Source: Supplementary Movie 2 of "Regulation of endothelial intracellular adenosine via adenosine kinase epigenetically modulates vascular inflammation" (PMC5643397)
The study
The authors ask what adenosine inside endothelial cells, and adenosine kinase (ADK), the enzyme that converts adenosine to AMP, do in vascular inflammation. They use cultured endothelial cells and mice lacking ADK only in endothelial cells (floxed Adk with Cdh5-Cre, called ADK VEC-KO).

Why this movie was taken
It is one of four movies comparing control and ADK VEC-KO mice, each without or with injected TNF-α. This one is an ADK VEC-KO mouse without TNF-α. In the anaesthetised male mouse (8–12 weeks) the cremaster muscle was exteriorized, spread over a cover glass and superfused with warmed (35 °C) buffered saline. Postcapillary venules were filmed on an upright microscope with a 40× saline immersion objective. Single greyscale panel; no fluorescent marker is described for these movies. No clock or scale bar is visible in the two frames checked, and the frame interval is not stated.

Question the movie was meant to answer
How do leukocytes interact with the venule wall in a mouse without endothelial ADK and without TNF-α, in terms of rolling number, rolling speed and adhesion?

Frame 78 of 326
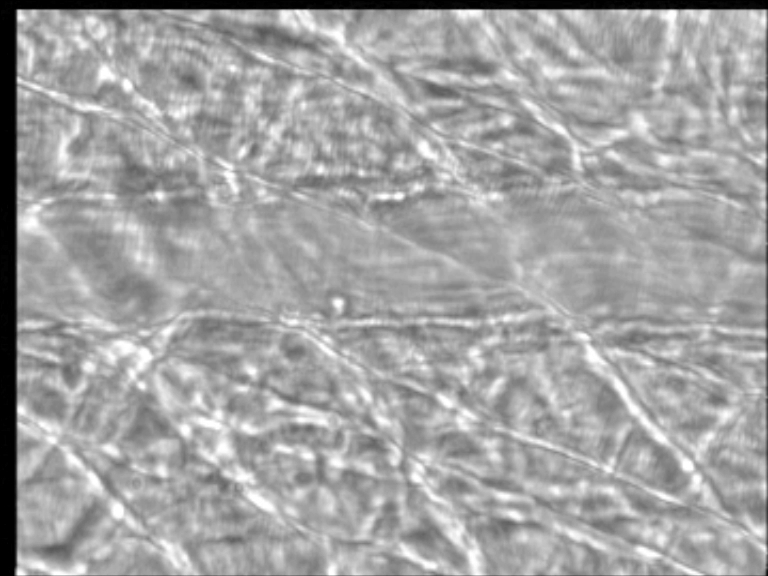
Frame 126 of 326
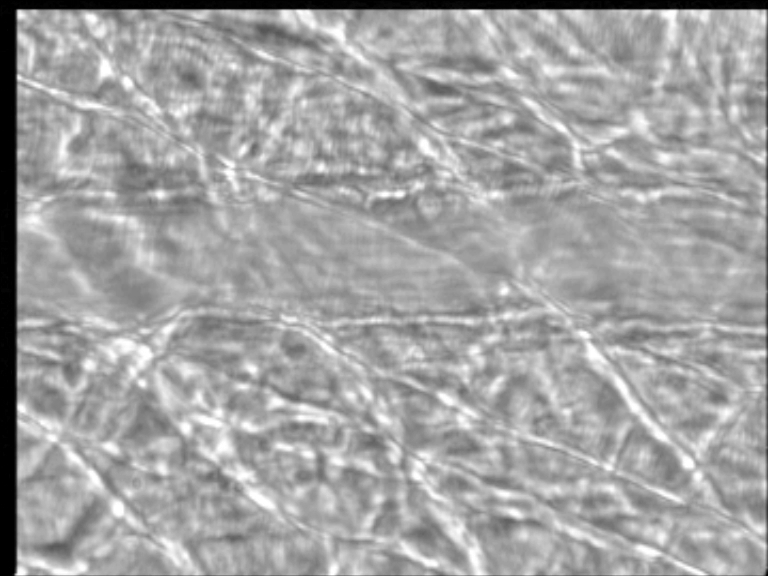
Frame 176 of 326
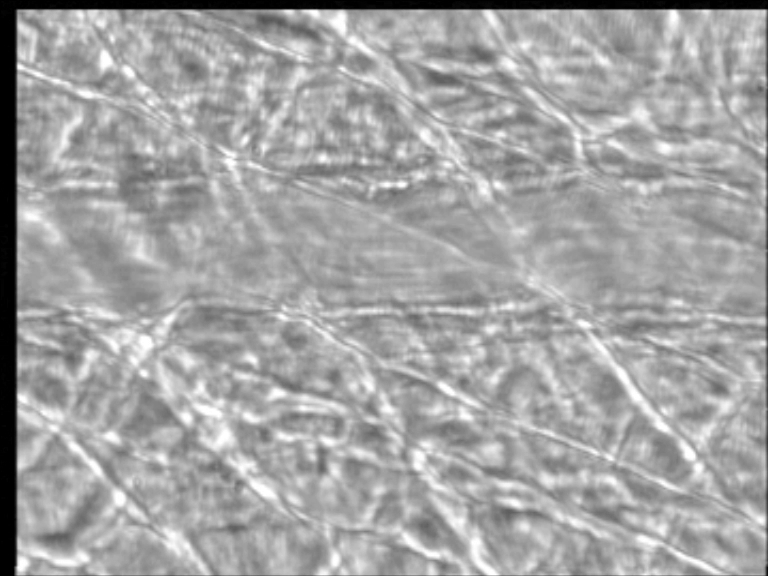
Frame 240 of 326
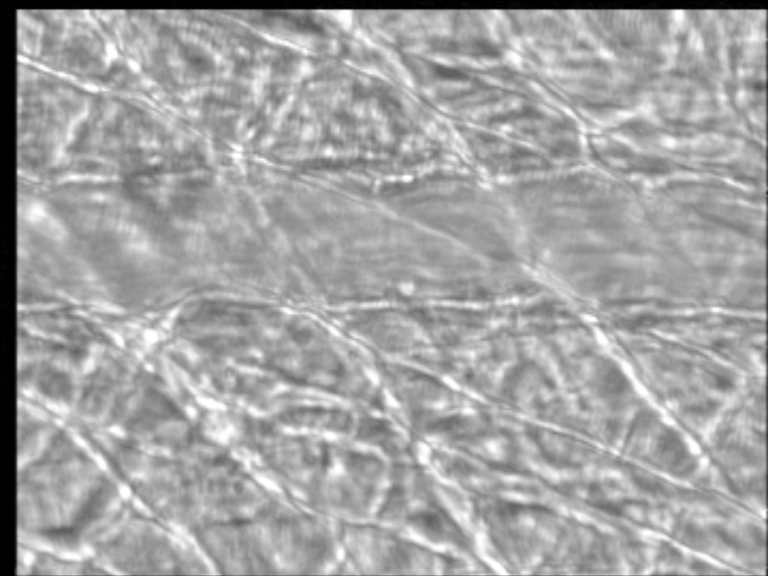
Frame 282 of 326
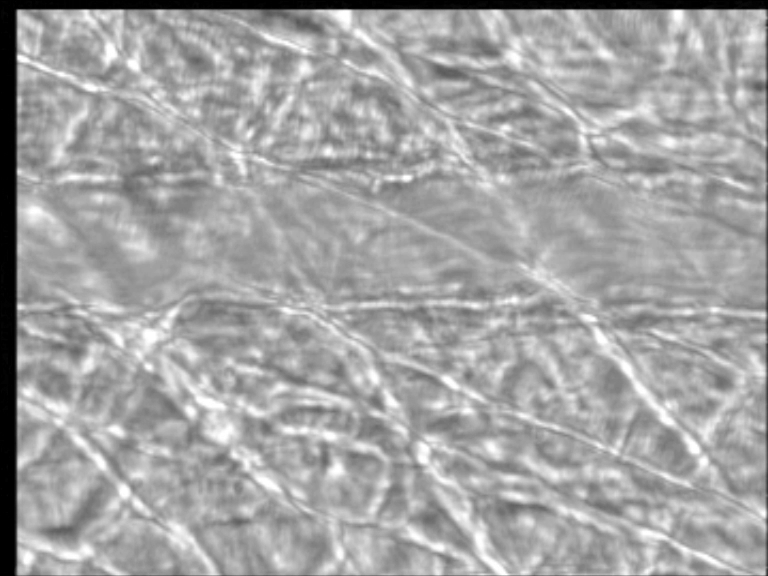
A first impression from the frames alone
Two leukocytes stall at nearly the same point on the endothelium about 160 frames apart. The leading lower-wall leukocyte almost stops at about frames 102-112, after fast rolling and before a fast run. The second lower-wall leukocyte stalls at about frames 260-274. On the contact sheets both stalls lie at the same place along the wall, within a few hundredths of a lumen width by eye. Notes 6 and 9 put these pauses down to each cell's own chance bonds. A shared site instead suggests (inference) a fixed property of the endothelium there, such as a P-selectin-rich patch, a junction, a protruding nucleus or a local dip in shear. Two cells can coincide by chance, and each also paused at places the other did not.

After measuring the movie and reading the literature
Two rolling white cells slow at one spot
In one small vein, the two white blood cells tracked along the same wall, passing about 160 frames apart, both slowed about fourfold near the same spot (roughly 1.5 micrometres apart) and then sped up again, which may mark a fixed local feature but could also be coincidence because only two cells passed.

The tests that would settle the cause cannot be run here: the movie carries no marker for selectins, junctions or nuclei, gives no wall shear, and no third lower-wall cell crosses the site.

Leukocytes rolling in an uninflamed venule move in jerks, usually put down to chance making and breaking of selectin bonds. The first reader noticed that two cells on the lower wall seemed to stall at one place about 160 frames apart. I registered every frame to the tissue at that wall, because the field drifts by about 20 px, and dropped 46 duplicated frames.

The observation holds for 2 of 2 tracked cells. Their slowest points on the shared wall lie at x = 428 and 423, about 1.5 µm apart by my estimate from the Fig 3f scale bar. Cell 1 fell from 5.2 to 1.3 px/frame and then ran at 5.8; cell 2 fell from 2.2 to 0.61 and recovered to 2.0. Neither stopped. A vessel-wide flow dip does not explain it: cell 2 dipped only slightly while cell 1 slowed, and an upper-wall cell ran at 2.7 px/frame while cell 2 slowed.

Whether the site is a fixed property of the wall cannot be told. A random shift matches the slowest points this closely with p = 0.028, or 0.056 to 0.17 once other pauses may match, and the tests were chosen after the coincidence was seen. Cell 2 has an equally deep stall at x = 319 that cell 1 does not share, and under heavier smoothing that becomes its slowest point. Whole-track agreement is weak (r 0.15-0.47, p 0.05-0.34).

The other movies add little. In the wild-type movie without TNF-α, 3 of 3 tracked cells crossing one upper-wall segment run fast there, beside a cell attached to the wall. This suggests that place can matter, through geometry or brief detachment. Re-tracking showed no reliable agreement in the slow stretch, and some pair correlations changed with tracking settings. Movies 3 and 4 have too few usable overlapping tracks.

The paper reports mean velocity, flux and adhesion only. The nearest papers opened concern adhesion after vessel expansions and transmigration hot spots. Ten searches found no direct match, but older venule work is poorly covered. I rate this a real coincidence of slowing with an unproven cause: a fixed wall or flow feature about 50%, chance about 45%. Nothing ties it to ADK.

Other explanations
1) Chance overlap of two jerky rollers: about 45%. For: two cells, several pauses each, p up to 0.17 when more pauses are allowed, unshared stall at 319. Against: slowest shared-wall points 5 px apart.
2) Vessel-wide flow dip: about 3%. While cell 1 slowed (f98-114) cell 2 moved at 1.54 px/frame, against 1.76 before and 2.16 after, a small dip. While cell 2 slowed (f258-274) an upper-wall cell ran at 2.7 px/frame, against 1.8 just before and 1.2 just after (same with two tracking widths).
3) Registration, duplicate-frame or tracking artefact: about 2%. Slowing shows in the kymograph and close-ups. Breathing jumps fall inside both windows but recur about every 22 frames all through.
4) Off-centre bright spot on a rotating cell: unlikely; spot height changes about 2-3 px near the site.
5) Local widening or shear dip as the fixed cause: not excluded, a version of the leading reading. The lumen-width trace hints at a wider stretch (about 134-137 px at x 410-440 versus 123-128 at 360-400), but the upper-wall detection jumps between features.

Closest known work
Nearest opened: PMC6008471 (passages): leukocytes adhere preferentially just after vessel expansions. Same: position along a vessel wall governs leukocyte interaction. Differs: adhesion, not successive rollers slowing briefly at one site.
PMC9715433 (opened, passages): hot spots where lymphocytes cross high endothelial venule walls, with neutrophil hot spots cited. Same: successive cells share sites. Differs: transmigration, not rolling.
PMC4396399 (not opened; abstract): S1P mobilises endothelial P-selectin for rolling.
Left as new: only a two-cell example of transient slowing while rolling at one site. Older venule studies of single-cell rolling velocity are recalled from memory and untested.

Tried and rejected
Whole-profile correlation of the two cells: weak and smoothing-dependent. Upper-wall pair in this movie: r=0.59, p=0.20. Movie 1 as independent support for shared slow sites: pairs 1-2, 1-4 and 2-4 gave r 0.97, 0.91, 0.90 (p <0.01, 0.037, 0.015) but pairs 2-3 and 3-4 gave 0.31 (p=0.16) and 0.75 (p=0.08). Re-tracking with sparse waypoints and two corridor widths moved pair 2-3 to 0.11-0.48, pair 3-4 to 0.51-0.94 and pair 2-4 beyond x 215 to -0.23 or 0.86; so I dropped it as proof of shared slow sites. Movie 1 and upper-wall tracks keep duplicate frames. Lumen width: too noisy. Movie 4 lower wall: registration residue.

